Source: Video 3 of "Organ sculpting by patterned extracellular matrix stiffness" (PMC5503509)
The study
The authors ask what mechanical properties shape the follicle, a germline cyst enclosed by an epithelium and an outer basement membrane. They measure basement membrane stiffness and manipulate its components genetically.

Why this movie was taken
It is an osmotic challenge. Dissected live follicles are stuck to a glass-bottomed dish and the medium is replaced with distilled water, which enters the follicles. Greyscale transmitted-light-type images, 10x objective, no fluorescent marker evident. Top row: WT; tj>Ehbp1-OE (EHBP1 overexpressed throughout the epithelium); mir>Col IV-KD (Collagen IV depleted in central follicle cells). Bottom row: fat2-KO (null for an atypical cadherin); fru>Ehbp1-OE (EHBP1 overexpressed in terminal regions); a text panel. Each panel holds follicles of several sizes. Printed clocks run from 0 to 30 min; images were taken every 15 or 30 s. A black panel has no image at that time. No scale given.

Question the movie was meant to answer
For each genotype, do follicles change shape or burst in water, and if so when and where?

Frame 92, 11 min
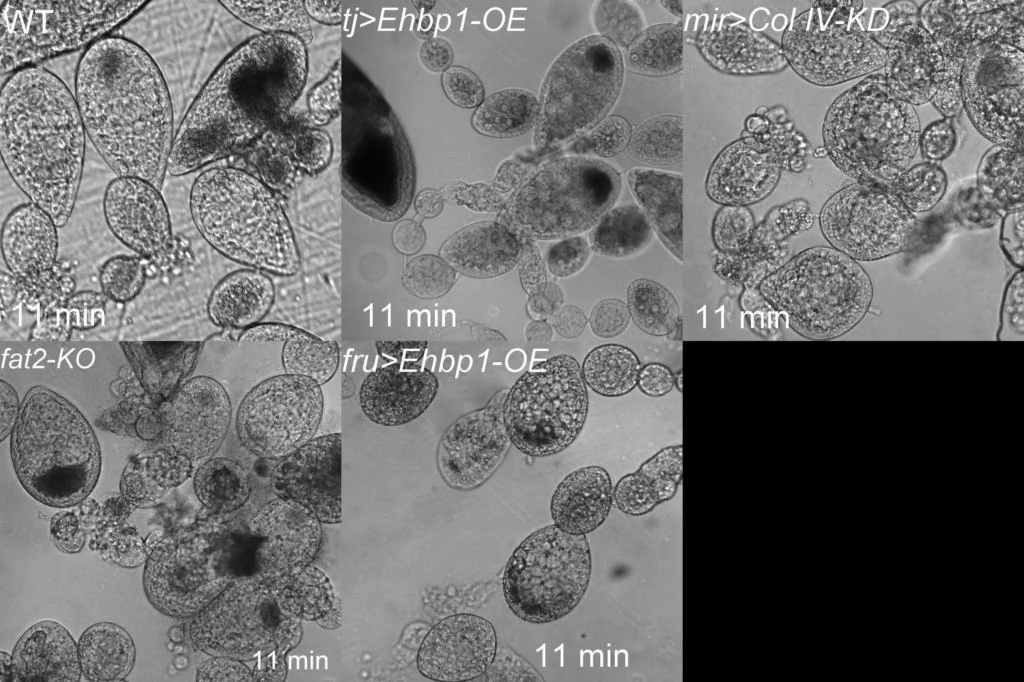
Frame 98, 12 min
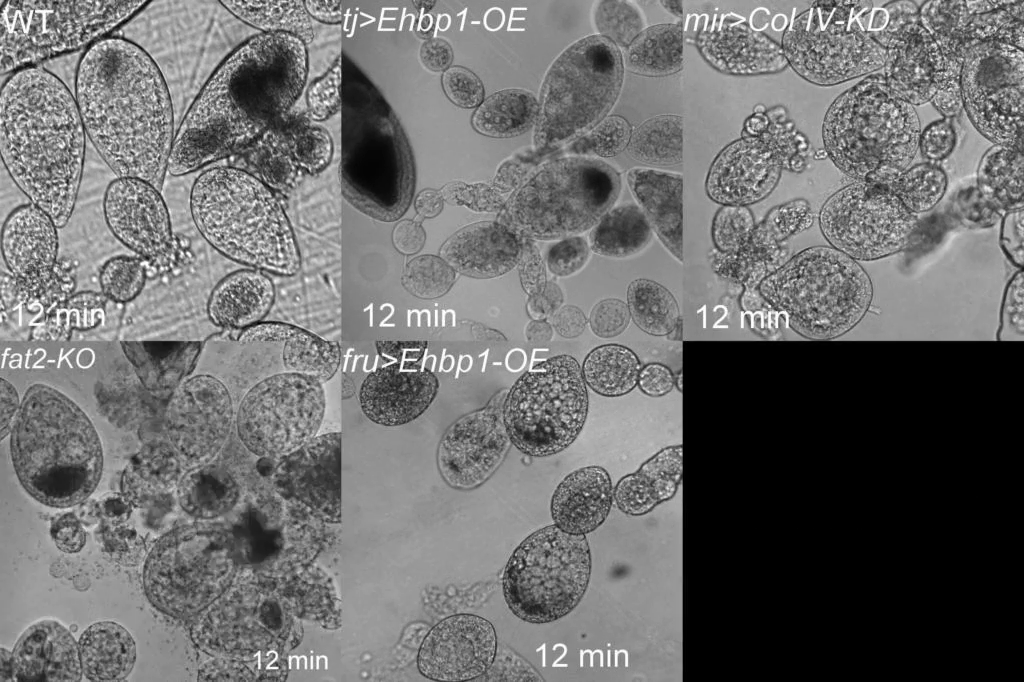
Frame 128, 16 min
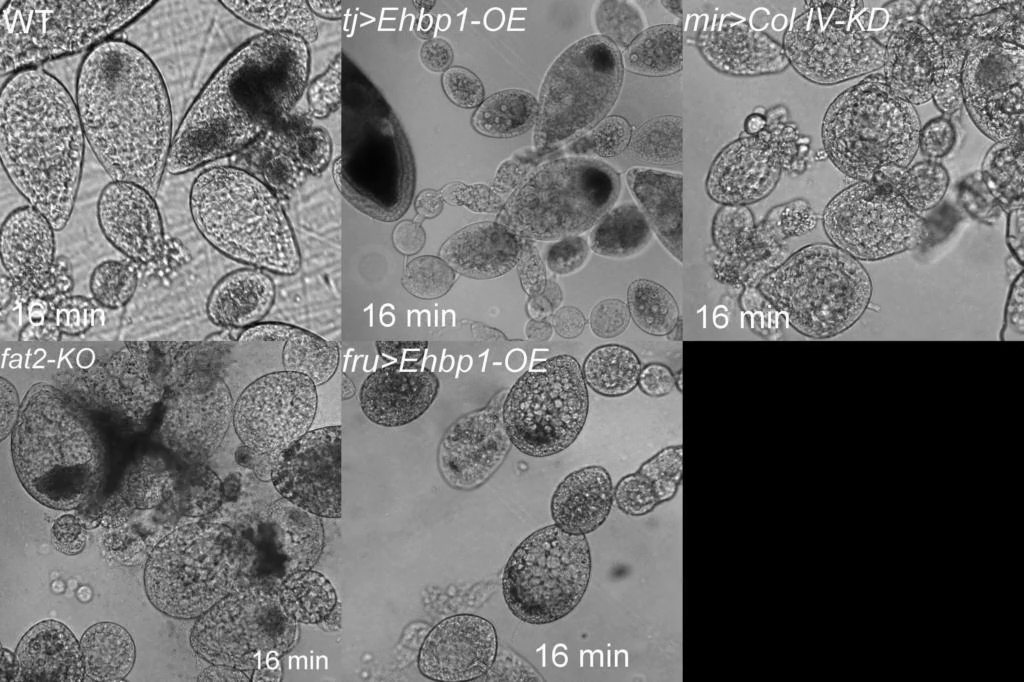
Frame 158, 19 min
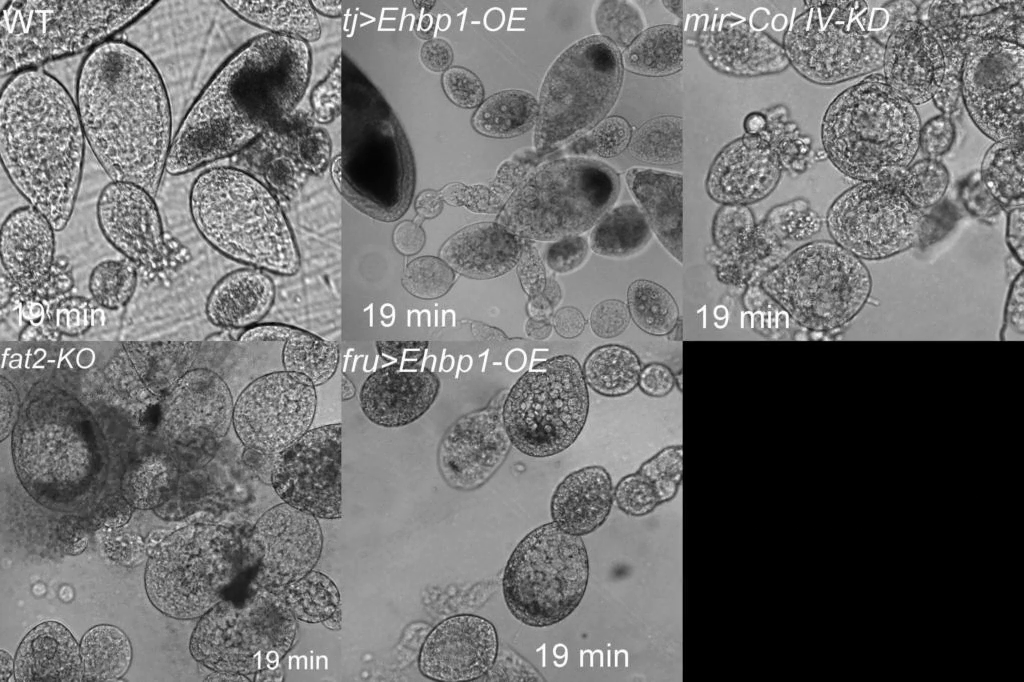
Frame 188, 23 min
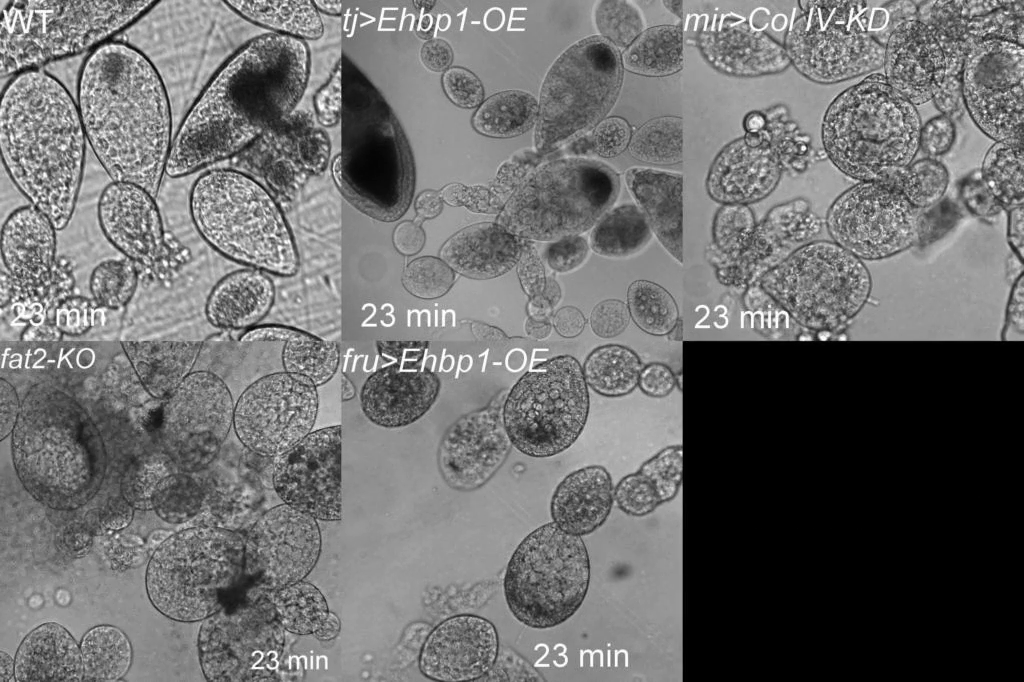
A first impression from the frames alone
Burst follicles regain a closed outline and re-expand, with a compact yolk clump sitting at the opening. Seen: the first burst follicle narrows as its yolk leaves at 7-9 min. From about 12 min it becomes visibly broader and rounder, and by 18-24 min it has a smooth, almost closed contour with the expelled clump still at the mouth. The second follicle also ends with a continuous pale outline and a dark clump at its tip. Inference: coagulated yolk may plug the tear, so remaining solutes draw in water and re-pressurise the envelope. This would mean a burst is not a terminal loss of pressure, and it could explain two-stage emptying. Caution: the disturbance at 12 min changed the focus, although the broader outline persists afterwards.

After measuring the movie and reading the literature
Burst follicle partly re-widens; plug not shown
In water, 1 of 3 burst fat2 mutant follicles that could be compared regained about half of the width it lost, almost entirely on the side touching a neighbour and largely before the yolk clump reached the opening, so the movie does not show that yolk plugs the tear and re-inflates the follicle.

What cannot be tested comes first. Whether the torn envelope is sealed or under pressure needs dye exclusion, z-stacks or removal of the clump; none is possible here. The movie can test only shape and timing.

When a water-swollen follicle tears, its stretched basement membrane should recoil. The first reader saw two burst fat2 follicles regain an outline and re-expand, and proposed a yolk plug. Re-widening holds in 1 of those 2, and in 1 of 3 burst follicles that I compared. It repeats in 0 of 2 other movies.

The first follicle tears at frames 58-60. Mean width falls from 88.0 to 75.5 px, stays near 77 until 102, then rises to 82.5 by 140 and 82.8 at 198. Width is unchanged across the bath disturbance, and an unburst follicle changes little in scale, so focus is not the main cause.

The recovery is one-sided. In 4 of 4 transects the wall against the lower neighbour moves out by 7.5-11.5 px while the opposite free wall ends 2.5-3 px further in; the posterior pole stays recoiled. This favours relief of a flattened contact. It is not decisive: the free wall moved out by up to 2.5 px earlier, a slack bag could round out only its flat side, most of the widening precedes the neighbour's visible pivot, and the pivot step does not raise the mean.

The compact clump swings to the mouth only at about 146-150. All four transects had already gained 4-8.5 px. Three then gained a further 2.5-5.5 px, partly in a joint shift of the follicle, and a looser yolk neck was in the mouth earlier. Partial obstruction therefore remains possible, at about 15%.

Comparisons are mixed in quality. The second follicle's tip does not re-widen, but only the tip is in view. The upper-right follicle keeps a smooth outline without a clump and shows no width gain by eye, yet its automatic area rises 8% late, in a contour contaminated by an overlapping neighbour. WT Video 1 stays level with material in its breach; fat2 Video 2 ends after about 30 s.

In the second follicle, yolk reaches the tip minutes after the first breach and erupts. Continued swelling of the oocyte could drive this; that is inference, n = 1.

The source paper scores bursting, not its aftermath, in the passages and figures I opened. Lipid vesicles reseal and swell again, but no seal is shown here. I put contact relaxation at about 50% and rate the finding of low interest.

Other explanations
1. Yolk plug, sealing and osmotic re-inflation. For: about half the lost width returns; a loose yolk neck is in the mouth earlier; the outline becomes nearly closed; 3 of 4 transects gain 2.5-5.5 px after the clump arrives. A slack bag could also round out only its flat wall, so one-sidedness does not exclude it. Against: all four transects gain 4-8.5 px before the compact clump arrives; follicle 2's tip does not re-widen; Video 1 stays level with material lodged in the breach. About 15%.
2. Residual swelling of intact cells in an open shell. For: follicle 2's yolk keeps advancing after the first breach; rounded cells remain inside the torn Video 2 follicle. Against: follicle 1 had already lost most of its yolk; no cells are resolved in it. About 25%.
3. Refocus, tilt or movement of an open shell. For: bath disturbance at 93-98; both walls shift together at 160-164 as the outline becomes crisp. Against: width is the same across the disturbance and drifts smoothly from 102 to 140; the control changes little in scale. About 10% for the whole effect, likely for the crispness.

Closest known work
Nearest by experiment: PMC5503509 (source, opened), same assay, nothing found on events after bursting. Nearest by mechanism: PMC4197780 (opened by search terms), lipid vesicles in a hypotonic bath burst, lose part of their solute, reseal within about 1 s and swell again; here a torn collagen sheet with no demonstrated seal. Opened with no match for the terms searched: PMC10335704 and PMC12467077. Opening only, not opened: PMC7703951, pressure gradient across nurse cells in normal follicles. Pastor-Pareja and Xu 2011, the origin of the assay, not opened. Left as new: the post-burst time course of one follicle and the two-step emptying of another; the search was short, so absence in print is provisional.

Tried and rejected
Green-channel area in Videos 1 and 2 leaked out of the contour; transect widths used instead, where some columns jump to wrong peaks. First edge tracker jumped edges at -25 and -5; guided tracker used, its waypoints set by eye, so it is not blind. Radial areas fail where follicles overlap or yolk covers them. Whole area of follicle 1 not measured: its mouth is hidden. Corrected from my first version: the 160-164 step is outward at -5, +5 and +12 but inward at -15, and widening did not wholly stop when the clump arrived.

